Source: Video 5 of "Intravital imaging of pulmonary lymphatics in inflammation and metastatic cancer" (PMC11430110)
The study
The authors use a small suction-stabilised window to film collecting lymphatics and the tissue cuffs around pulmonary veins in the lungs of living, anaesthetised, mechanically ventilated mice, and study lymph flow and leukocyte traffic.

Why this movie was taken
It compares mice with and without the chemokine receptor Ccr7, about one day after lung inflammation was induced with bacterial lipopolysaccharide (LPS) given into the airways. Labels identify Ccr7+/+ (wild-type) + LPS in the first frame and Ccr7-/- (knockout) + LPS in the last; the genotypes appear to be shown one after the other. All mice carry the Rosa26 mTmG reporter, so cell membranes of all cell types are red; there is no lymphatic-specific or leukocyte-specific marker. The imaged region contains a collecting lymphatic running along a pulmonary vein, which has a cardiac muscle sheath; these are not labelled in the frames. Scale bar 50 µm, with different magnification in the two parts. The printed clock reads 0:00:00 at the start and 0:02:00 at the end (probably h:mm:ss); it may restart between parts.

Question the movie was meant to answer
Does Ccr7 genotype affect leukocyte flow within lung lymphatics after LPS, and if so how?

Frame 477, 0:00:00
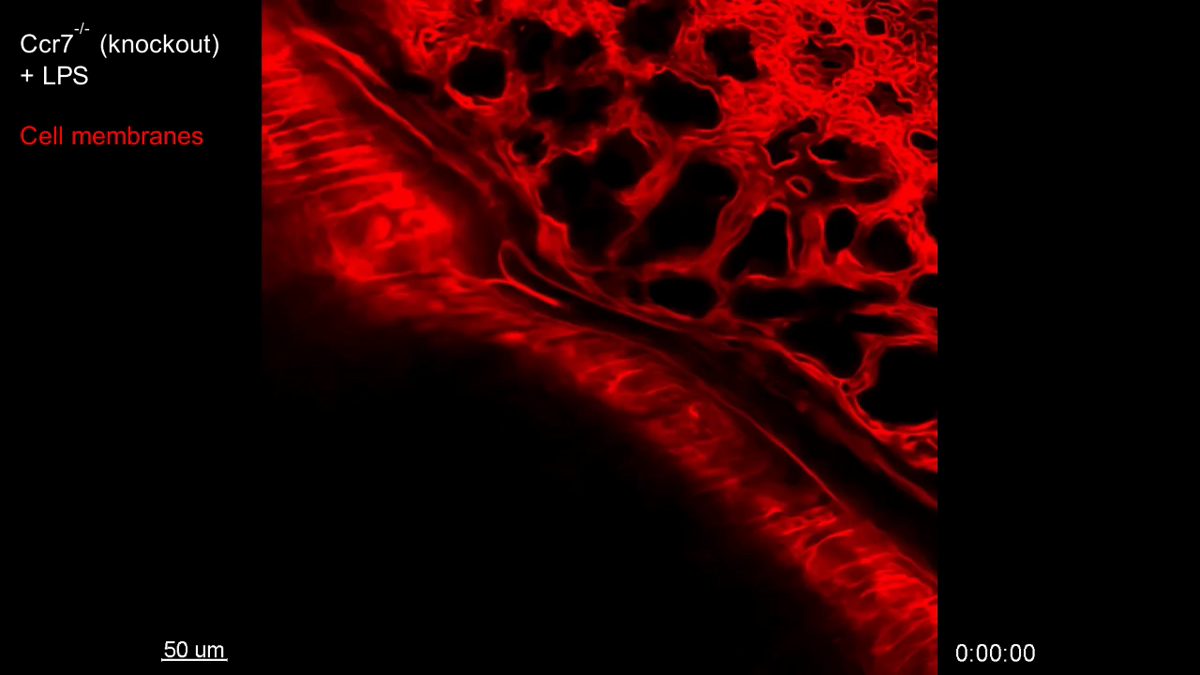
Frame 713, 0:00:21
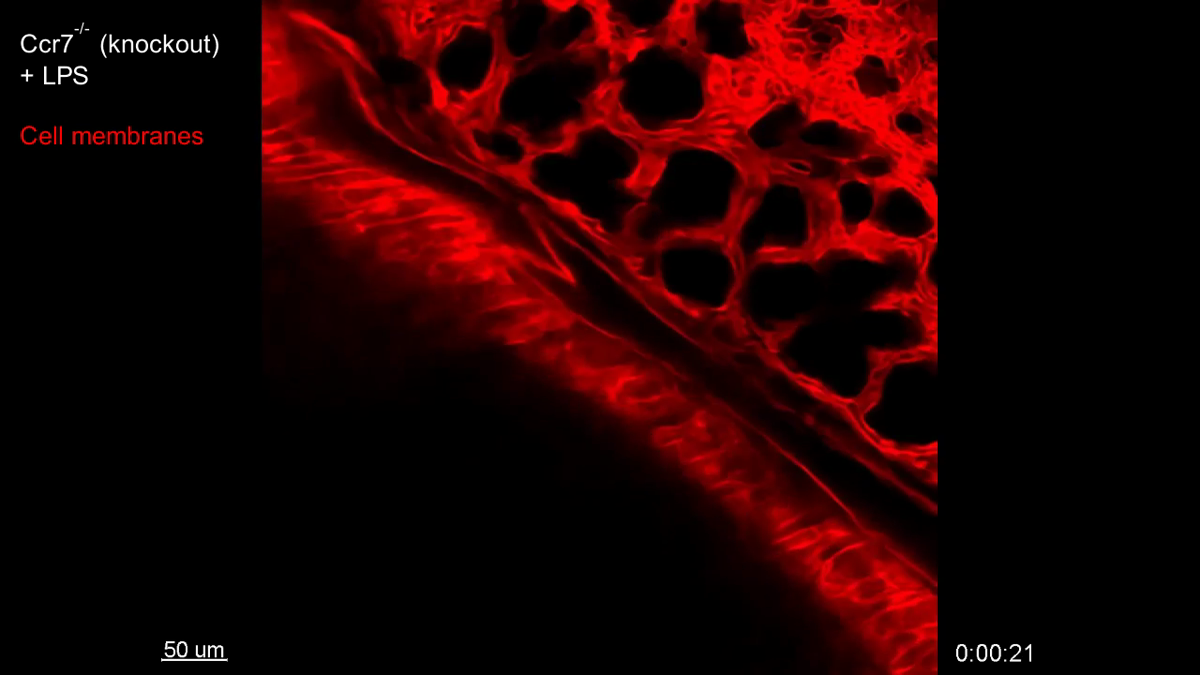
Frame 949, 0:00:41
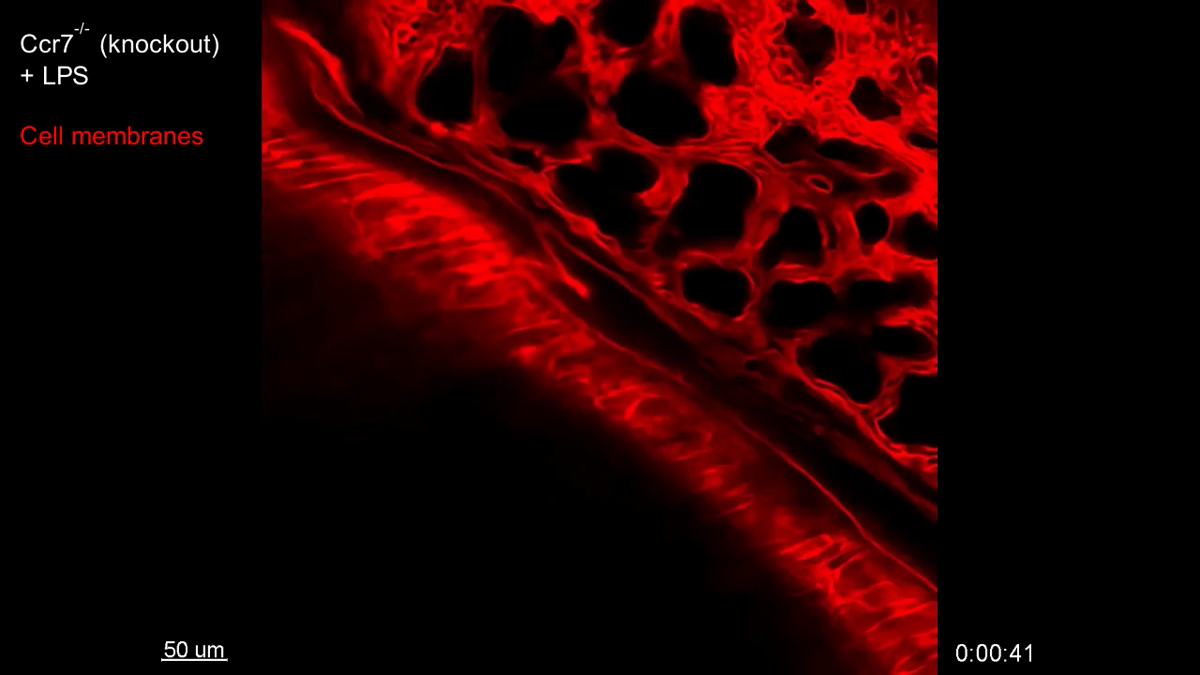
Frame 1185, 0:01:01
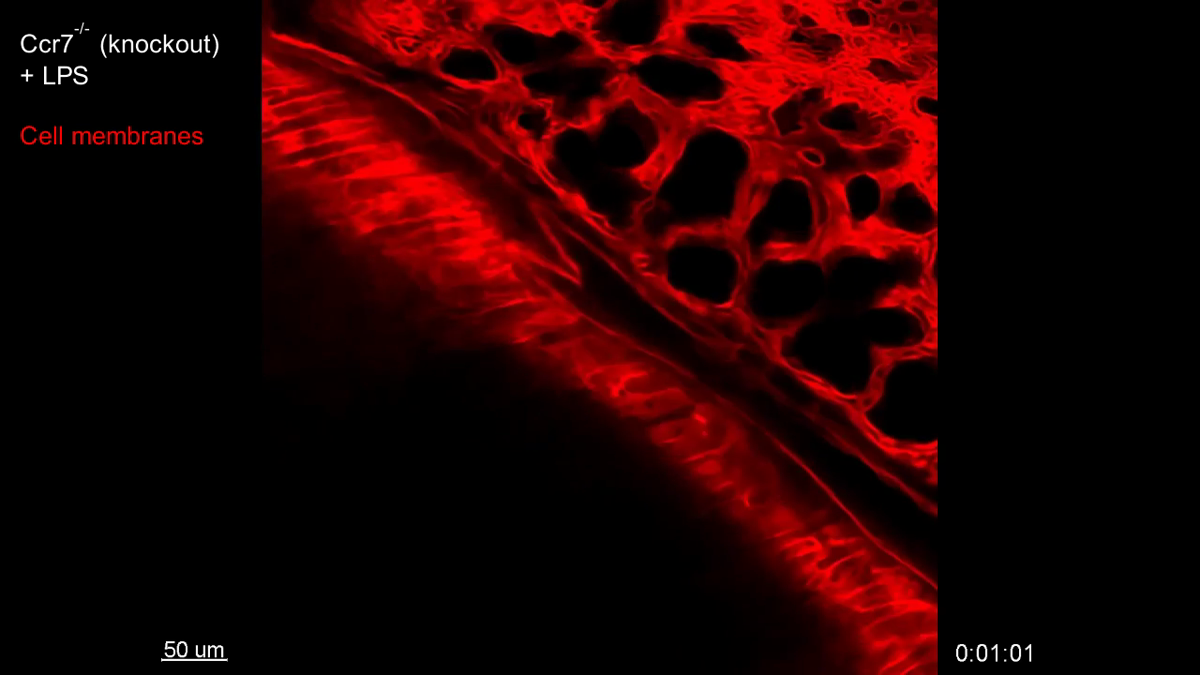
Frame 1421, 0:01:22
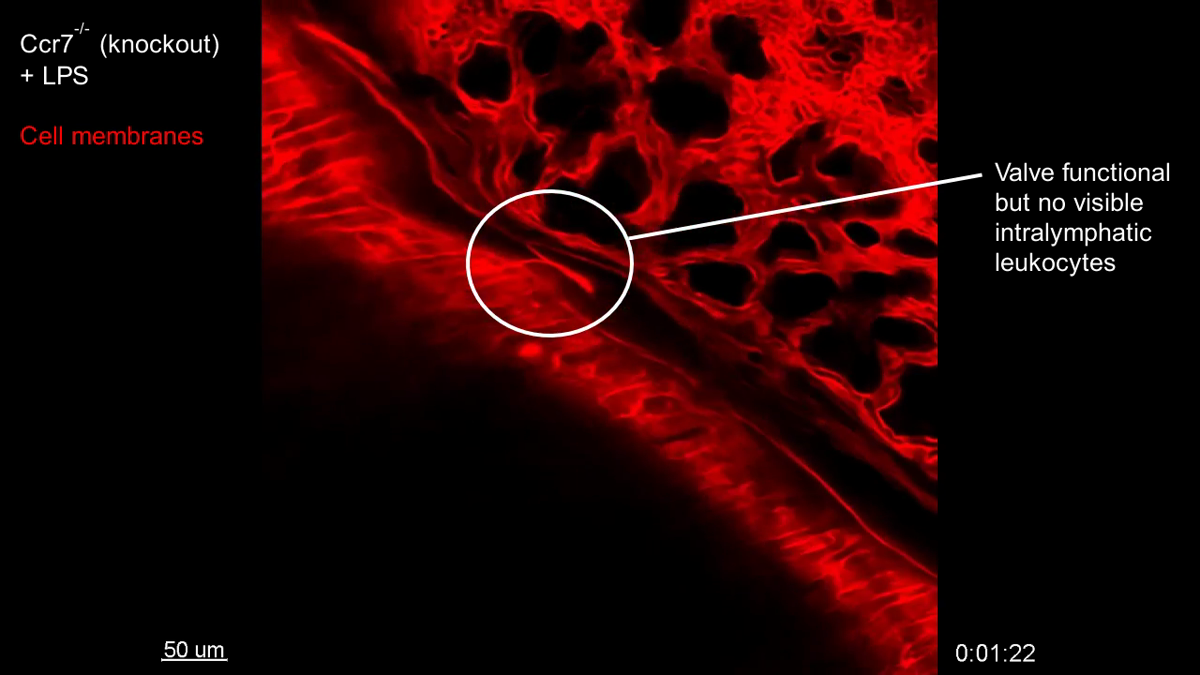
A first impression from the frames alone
The apparent period of the regional displacement lengthens from about 9.5 s to about 12 s midway, suggesting a drifting heartbeat rather than a fixed-rate ventilator. Seen in frames: splaying reaches the valve near 0:00, 0:09, 0:19, 0:28, 0:38, 0:48, 0:57, then 1:08, 1:20, 1:32, 1:45 and 1:57. The first six intervals average about 9.5 s and the last five about 12 s, which 'every 10-12 s' in the notes smooths over. Alveoli swell and shrink separately, about once a second in the sampled views. Inference: if this is a fast motion aliased by the scan, a very small change in its true rate would change the apparent period. A machine ventilator and a fixed frame rate should not drift, so a heart-driven motion is favoured. This bears on the unresolved question of whether heart or breath moves the valve.

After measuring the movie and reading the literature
Apparent ten-second tissue wave is probably strobed heartbeat
In one knockout clip, the slow wave that bends the lung tissue every 10 to 12 seconds is best explained as a heartbeat of about four per second caught slightly out of step by the scanning microscope, so its lengthening midway probably means a heart-rate fall of about half a percent.

The decisive tests, an ECG and a readable ventilator pause, are not available. The pause movie still moves with the ventilator off, but as decoded its rate is ambiguous, and the ventilator itself was not recovered there. Cardiac origin is therefore an inference from one knockout clip.

In that clip the vein sheath, collecting lymphatic and alveoli appear to be bent by a wave that climbs the image about every ten seconds. With breathing motion removed, six intervals at the valve before one minute last 8.5-10.5 s and four afterwards 11.3-12.4 s. Three of three row bands show the shift; twenty of twenty constant-rate controls do not. The first reader's observation is confirmed.

The microscope draws each image line by line, so a fast event lands at a particular height. Breathing serves as a ruler. Each acquired image is shown three times, giving 3.85 images per second, half the 7.7 in the journal version. Alveolar motion then falls at 124 breaths per minute, against 125 stated. Down one image, breathing advances 0.44 cycle and the wave 0.83-0.85, so the wave recurs about once per image, near 3.95 Hz: a plausible heart rate for an anaesthetised mouse. Each image catches the beat a little earlier, creating a false slow wave. On this reading the rate fell from 237.2 to 235.8 beats per minute.

Several measurements temper this. Slope ratios range lower in the upper rows (1.78-1.91), and the ventilator's slope differs between vertical and horizontal motion. They fix about one beat per image, not the exact rate, and a flipped scan, which would make the heart speed up, is not fully excluded. The ventilator also wandered by 0.3-0.4%, so the reader's argument that machines do not drift fails. A changed image clock is unlikely, because breath and wave shifted in opposite directions.

Sweeping bands appear in three of six clips examined, including the wild-type and one antibody clip; three lack them. Their rates, and any midway change, were not measured. Why two hearts should nearly match a frame rate is unexplained.

The nearest paper opened is a review of cardiac motion in laser scanning (PMC4428079); only this instance is new. Figure 4, which shows this experiment, contains stills and counts. The practical message is modest: slow motion here should not be read as lymphatic contraction. Whether the heartbeat works the valve is open. A leaflet bows in two of two example frames as the pulse passes, and one Figure 2G track spikes with the ventilator off, but opening and transport were not scored.

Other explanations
Image flipped relative to scan (ventilator 1.79 Hz, heart about 3.75 Hz): 9%. Still cardiac, but the rate would have risen. 107/min is far from the stated 125, yet the spread of slope ratios does not exclude it.
Ventilator itself as the slow wave: 2%; it is separately identified with half the phase slope.
Changed acquisition or playback rate near 1:00: 3%; even clock and opposite shifts.
A real slow travelling contraction of sheath or lymphatic: 4%. It would have to climb the image smoothly, alveoli included; not strictly excluded by geometry.
Two beats per frame (about 7.8 Hz): 1%; would double the slope.
Ventilator-heart coupling causing the step: cannot tell; both trends turn at about 40-60 s.

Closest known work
PMC4428079 (passages opened), nearest known: review of cardiac and breathing distortion within and between laser-scanned frames, gating and pacing, and heart-rate variability. Same mechanism. Left as new: only this instance, where breathing is used as a ruler to recover the rate in a lung lymphatic clip.
PMC11837973 (passages opened): journal version; gives 7.7 fps and suggests changes in the ability of 'cardiac motion' to drive lymph flow; no such analysis in passages found.
PMC3543396 (passages opened): discards frames distorted by cardiac and respiratory motion; no rate recovery.
PMC13289718 (search abstract only): rolling-shutter correction in point scanners.

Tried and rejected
PCA alone cannot assign true rates. The 0.83 and 1.10 Hz lines looked like two motions but are mirrored aliases of one ventilator, from decoding every 4th of tripled frames. Per-row peak picking gave erratic intervals (7-15 s) though the same means, about 9-10 and 11-12 s. A single-frame event detector caught 49 of 349 frames and favoured a slope of 0.5-0.8 cycle only weakly. Ventilator-pause movie: off gives candidates 2.86, 3.54 or 6.08 Hz; ventilator on peaked at 1.81 or 1.39 Hz and aliases, not at the expected 2.08, so that positive control failed and the pause is not used as proof.

